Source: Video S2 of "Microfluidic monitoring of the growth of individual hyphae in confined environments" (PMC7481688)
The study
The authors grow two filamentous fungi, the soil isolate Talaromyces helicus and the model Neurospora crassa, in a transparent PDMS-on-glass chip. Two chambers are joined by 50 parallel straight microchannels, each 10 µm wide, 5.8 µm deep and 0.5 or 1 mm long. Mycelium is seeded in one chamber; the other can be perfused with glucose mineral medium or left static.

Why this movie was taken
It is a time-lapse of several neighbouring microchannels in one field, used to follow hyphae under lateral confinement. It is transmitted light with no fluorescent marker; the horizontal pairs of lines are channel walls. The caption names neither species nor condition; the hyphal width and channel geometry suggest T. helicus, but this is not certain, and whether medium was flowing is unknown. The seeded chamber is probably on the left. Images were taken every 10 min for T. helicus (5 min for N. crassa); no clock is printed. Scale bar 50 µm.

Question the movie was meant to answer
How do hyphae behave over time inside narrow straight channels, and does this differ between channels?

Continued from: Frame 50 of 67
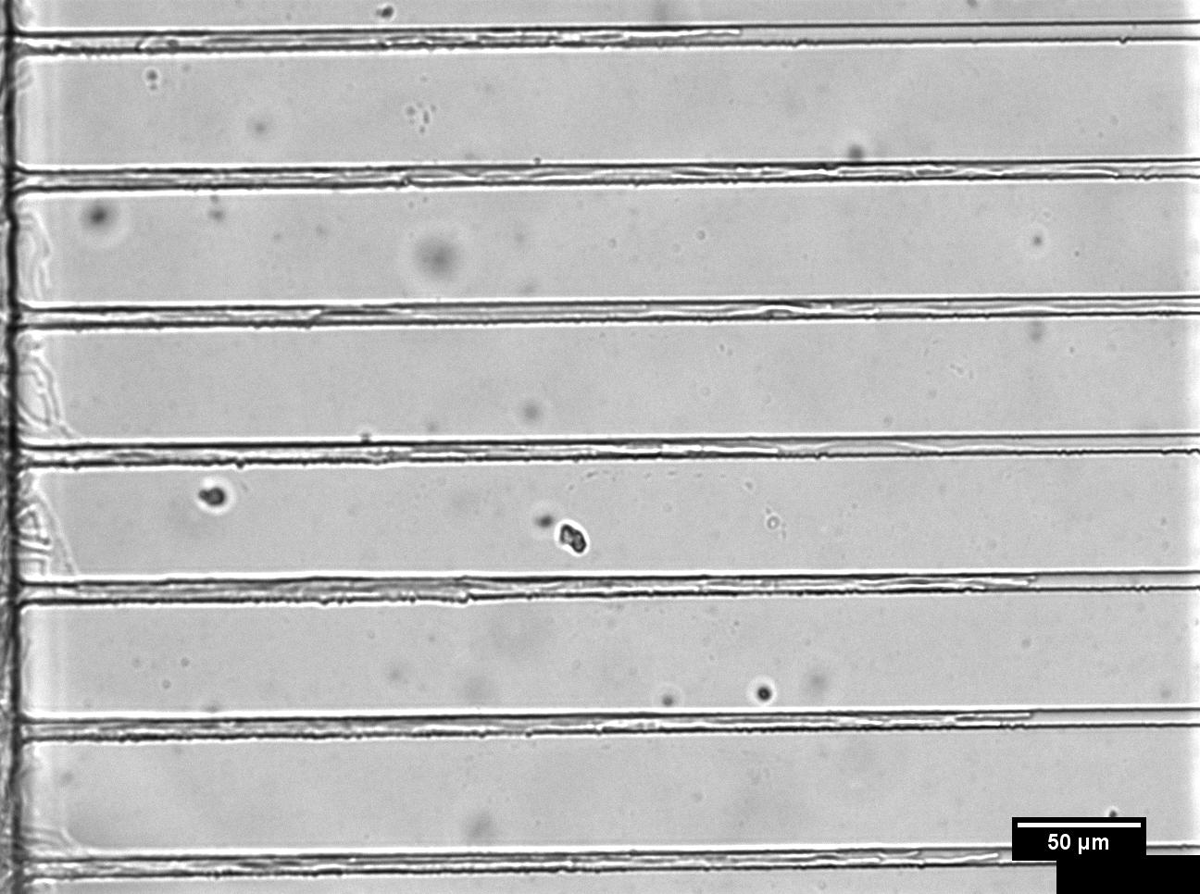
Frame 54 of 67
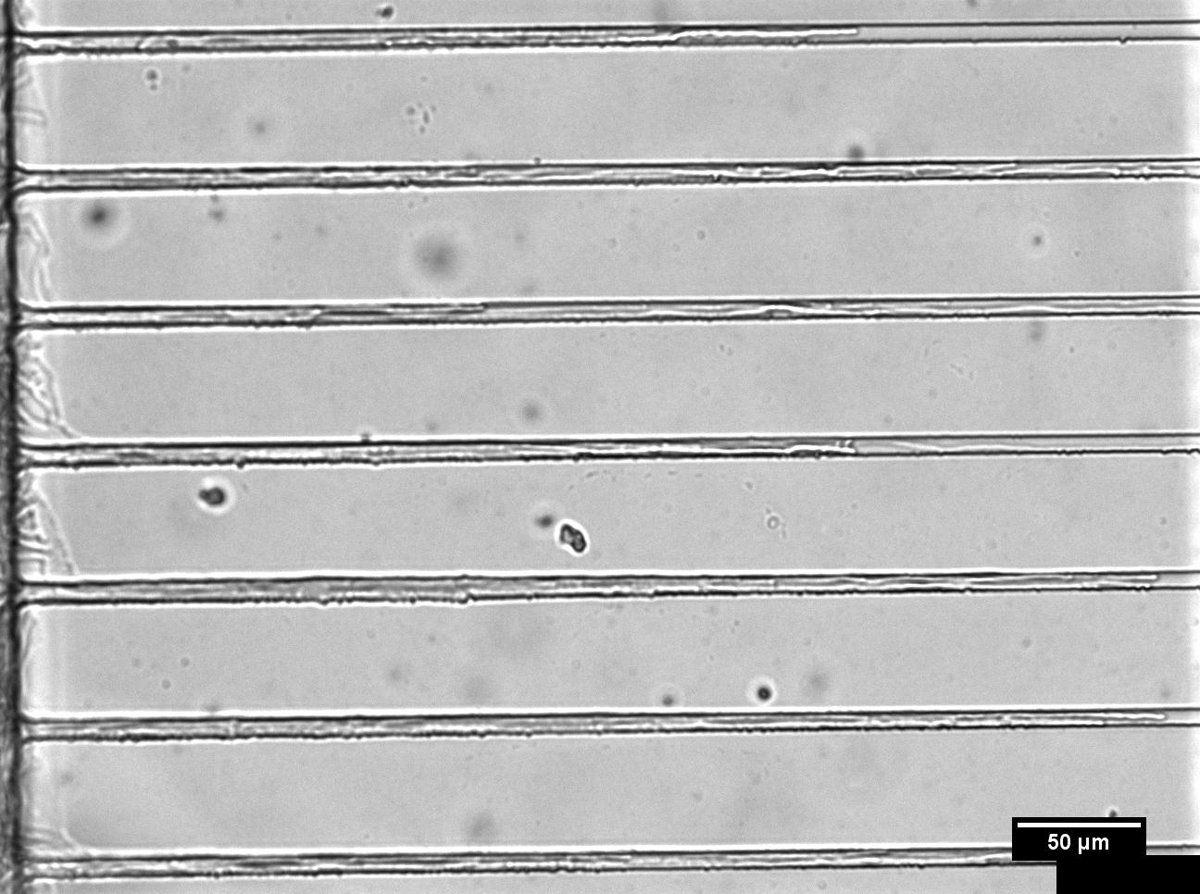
The leading follower in the lower pioneer's channel has stopped, and new tips are breaking out just behind it. Its apex gains only a few micrometres after frame 52 and stands still from frame 53 to 54, about 340 µm inside. At frame 54 two small buds rise from its flank within about 8 µm of the tip, where there was plain tube one frame earlier. Turgor and vesicle delivery have probably continued and been redirected to new sites once the old apex lost polarity, although no organelle is visible. No other tip is level with it, so here a branch just behind the apex is the simplest reading.

Elsewhere the front keeps extending. At the expected 10-min interval, the leading tips in the top channel, the second-lowest channel and the one just below the original three gain about 47–54 µm (1.2–1.35 µm/min), at least as fast as before despite longer tubes. The lowest tip passes behind the scale bar and cannot be measured. The follower in the middle pioneer's channel runs on along the wall to about 190 µm inside.

At the chamber edge, hyphae thicken within the arch above the lower pioneer's channel, and a new arch pushes out between the top and upper pioneer's channels, so wedging is still spreading to new gaps. The group at the next wall stays put.

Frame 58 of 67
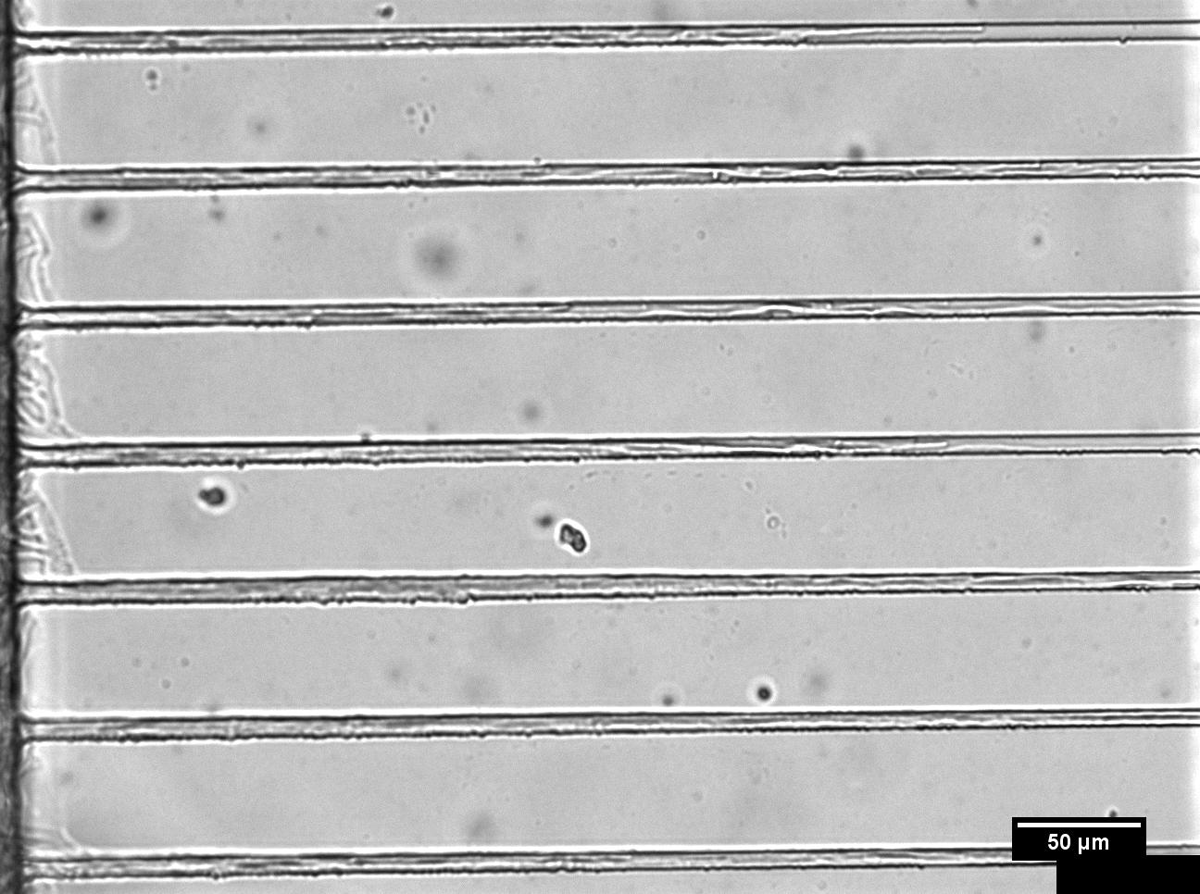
The stopped tip in the lower pioneer's channel has been bypassed by one of its own new branches. By frame 55 a tube grows forward from the budding site along the opposite wall while the old apex still stands where it stopped; the new tip then crosses the channel and gains about 30 µm by frame 58 (1.0 µm/min). The hypha thus restores its advance within roughly half an hour by changing growth site. A second tube follows along the wall behind it, either the old apex recovering or the next follower.

At the expected 10-min interval, the top-channel leader gains about 50 µm (1.3 µm/min) in even steps, and a second tip behind it advances by a similar amount. Sharing a channel therefore costs neither hypha visible speed, so nutrients and supply of wall material are probably not yet limiting there. The leader's older tube shifts sideways to the other wall around frame 55, probably pushed as the second hypha passes. The leaders in the second-lowest channel and the one just below the original three leave the field. The middle pioneer's follower gains roughly 35 µm, somewhat slower.

At the chamber edge, the arch between the top and upper pioneer's channels lengthens toward the upper pioneer's wall. The group at the next wall remains blocked.

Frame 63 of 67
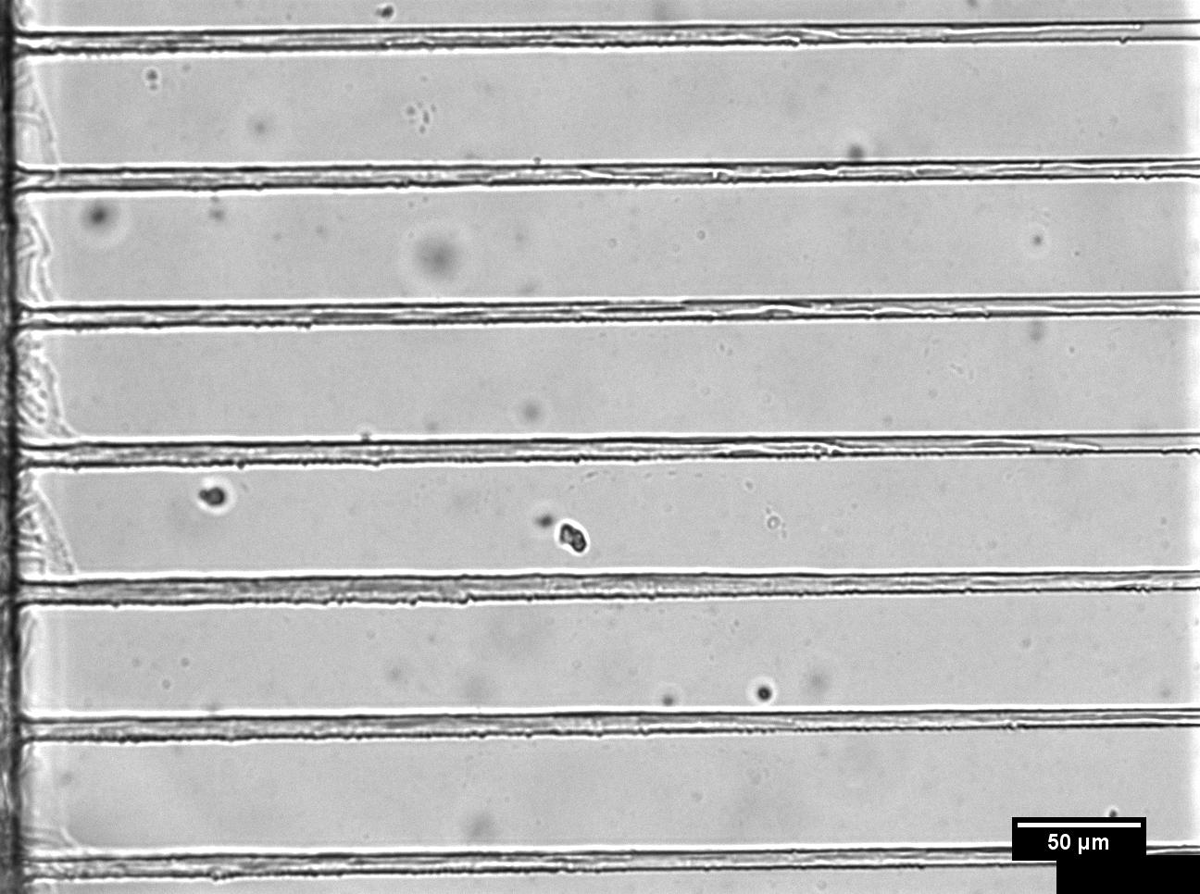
The colony is now mostly filling occupied channels from behind, and apical growth shows no general slowing. At the expected 10-min interval, the top-channel leader gains about 60 µm (1.2–1.3 µm/min), close to its earlier pace. In the lower pioneer's channel the branch that took over from the stopped apex matches it at about 1.2 µm/min, so a replacement tip can reach full speed. The follower in the middle pioneer's channel adds roughly 45 µm along the wall (0.9 µm/min), slower but active.

Oblique segments appear well inside the lower pioneer's channel around frames 59–61 and the upper pioneer's around frames 60–62. They lie at or just behind advancing tips, so they are probably tips crossing between walls rather than fixed side branches.

At the chamber edge, most arches barely change, but the newest one, between the top and upper pioneer's channels, reaches the upper pioneer's wall. By frame 63 a hypha lies across that wall and inside the channel, about 15 µm from the mouth. This is a second side entry, like the earlier one into the lower pioneer's channel, and again fits wedging under PDMS that is not tightly sealed. The group at the next wall is still blocked, so each wall seems to differ in how well it holds.

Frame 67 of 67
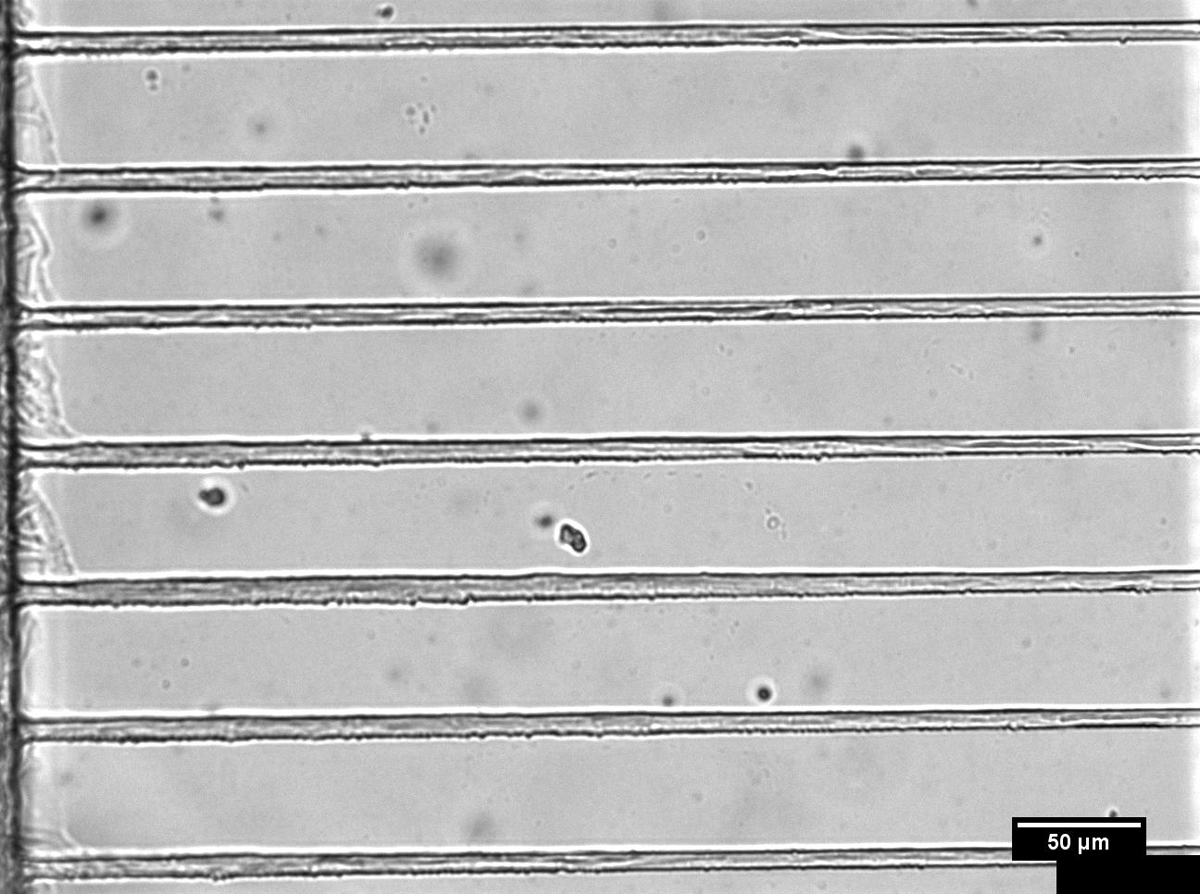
The colony ends the movie still growing, now mostly packing channels behind leaders that have left view. The top-channel leader exits during this interval, as does the leading tip in the lower pioneer's channel, so neither shows a terminal slowdown. The middle pioneer's follower gains about 40 µm along the wall, about 1.0 µm/min at the expected 10-min interval, close to its earlier pace.

The upper pioneer's recent oblique segment no longer stands out where it was, and the follower front has moved on past it, which supports a tip crossing between walls. Near the mouths, parallel hyphae fill much of each channel. The most crowded channel, just below the original three, is now about 9 µm between its wall lines, against about 7 µm when empty, while the top and middle pioneer's channels have not widened. Turgid hyphae are probably pushing the soft PDMS apart.

At the chamber edge, the hypha that crossed into the upper pioneer's channel stays in place and the other arches change little.

Overall, channels differ mainly in when they are invaded, how crowded they become, and when tips pause or branch. Pace varies less, which suggests that confinement steers tips without stopping apical growth.

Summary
A fungal colony explores the channels by tip growth: turgor pushes out soft new wall at each apex, while older tube stiffens and does not advance, although it can be pushed sideways when another hypha squeezes past. Times assume 10 min per frame. At the start, hyphae occupy three channels, and these pioneers extend at about 1.1–1.9 µm/min. One branches laterally at about 20 min; the branch meets the opposite wall and turns forward. From about 1.5 h, hyphae enter the channels below, and the top channel has an entrant at about 3.5 h. Walls repeatedly deflect tips without stopping them. Some tips do stop briefly: one in the second-lowest channel from 3.7 to about 4.2 h, two others for about 10 min near 6.5 h, and one in the lower pioneer's channel near 8.7 h, which is replaced by a branch arising just behind it. Later leaders mostly advance at 0.9–1.35 µm/min, with no lasting slowdown as their tubes lengthen. Followers and branches then pack the channels, while other hyphae arch out beyond the chamber edge, probably wedging beneath the PDMS, and twice enter a pioneer's channel through its side. By 11 h, hyphae fill much of each channel and all leading tips have left view or cannot be followed.

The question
The movie answers this partly. Hyphae in narrow channels keep extending, glance off the walls, branch and are joined by followers. Most branches turn forward, but one turns back toward the chamber (frames 42–46). All seven channels show this general pattern, but they differ in invasion time (frames 1, 10–16 and 22), crowding, branching and tip arrests (frames 23–26, 40–41 and 53–56). Pioneers generally outpace later invaders at the same depth (frames 7–38). The channels look alike in design, so these differences probably reflect arrival time and individual hyphae. The movie cannot show whether confinement changes speed or branching, because it has no unconfined control. Species and flow are also unconfirmed, and growth speed does not settle the species. By the scale bar the wall lines lie about 7 µm apart rather than 10 µm, so absolute lengths and speeds carry some uncertainty. Crowding hides individual hyphae late on.

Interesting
1. Tips that stop recover or are replaced from within a few micrometres of the apex. The clearest case is in the lower pioneer's channel: the tip stops, two buds rise just behind it, and one grows past the old apex (frames 53–58). In the second-lowest channel a stopped tip rounds up and two tubes lead on (frames 23–32), but a follower arriving at that moment may be one of them. Confidence is high for the first, low for a split in the second. Loss of the Spitzenkörper precedes apical branching in *N. crassa* (PMC6613077), but the cause here is a guess. FM4-64 or a tagged Spitzenkörper protein at shorter intervals would test it.

2. Pioneers grow faster than later invaders at similar depth (about 1.4–1.9 against 1.0–1.2 µm/min some 200–300 µm in). Leading hyphae may command more cytoplasmic supply. Confidence is moderate, since few tips were measured, the upper pioneer slowed to about 1.3 µm/min before leaving view, and late leaders later reached 1.2–1.35. Tracing lineages back into the chamber, or cutting a pioneer with a laser to see whether followers speed up, would test this.

3. The channel just below the original three widens by about 2 µm as it becomes packed, with both walls moving outward (frame 67 against frame 8), while the top and middle pioneer's channels do not. Crowded, turgid hyphae are probably deforming the PDMS, the same force that could open gaps at the chamber edge; *N. crassa* tips can also deform PDMS slightly (PMC6613077). Confidence is moderate, because refraction at the walls could still mimic part of the change. Confocal imaging of dyed medium, repeated in stiffer PDMS or under osmotic shock, would test it.

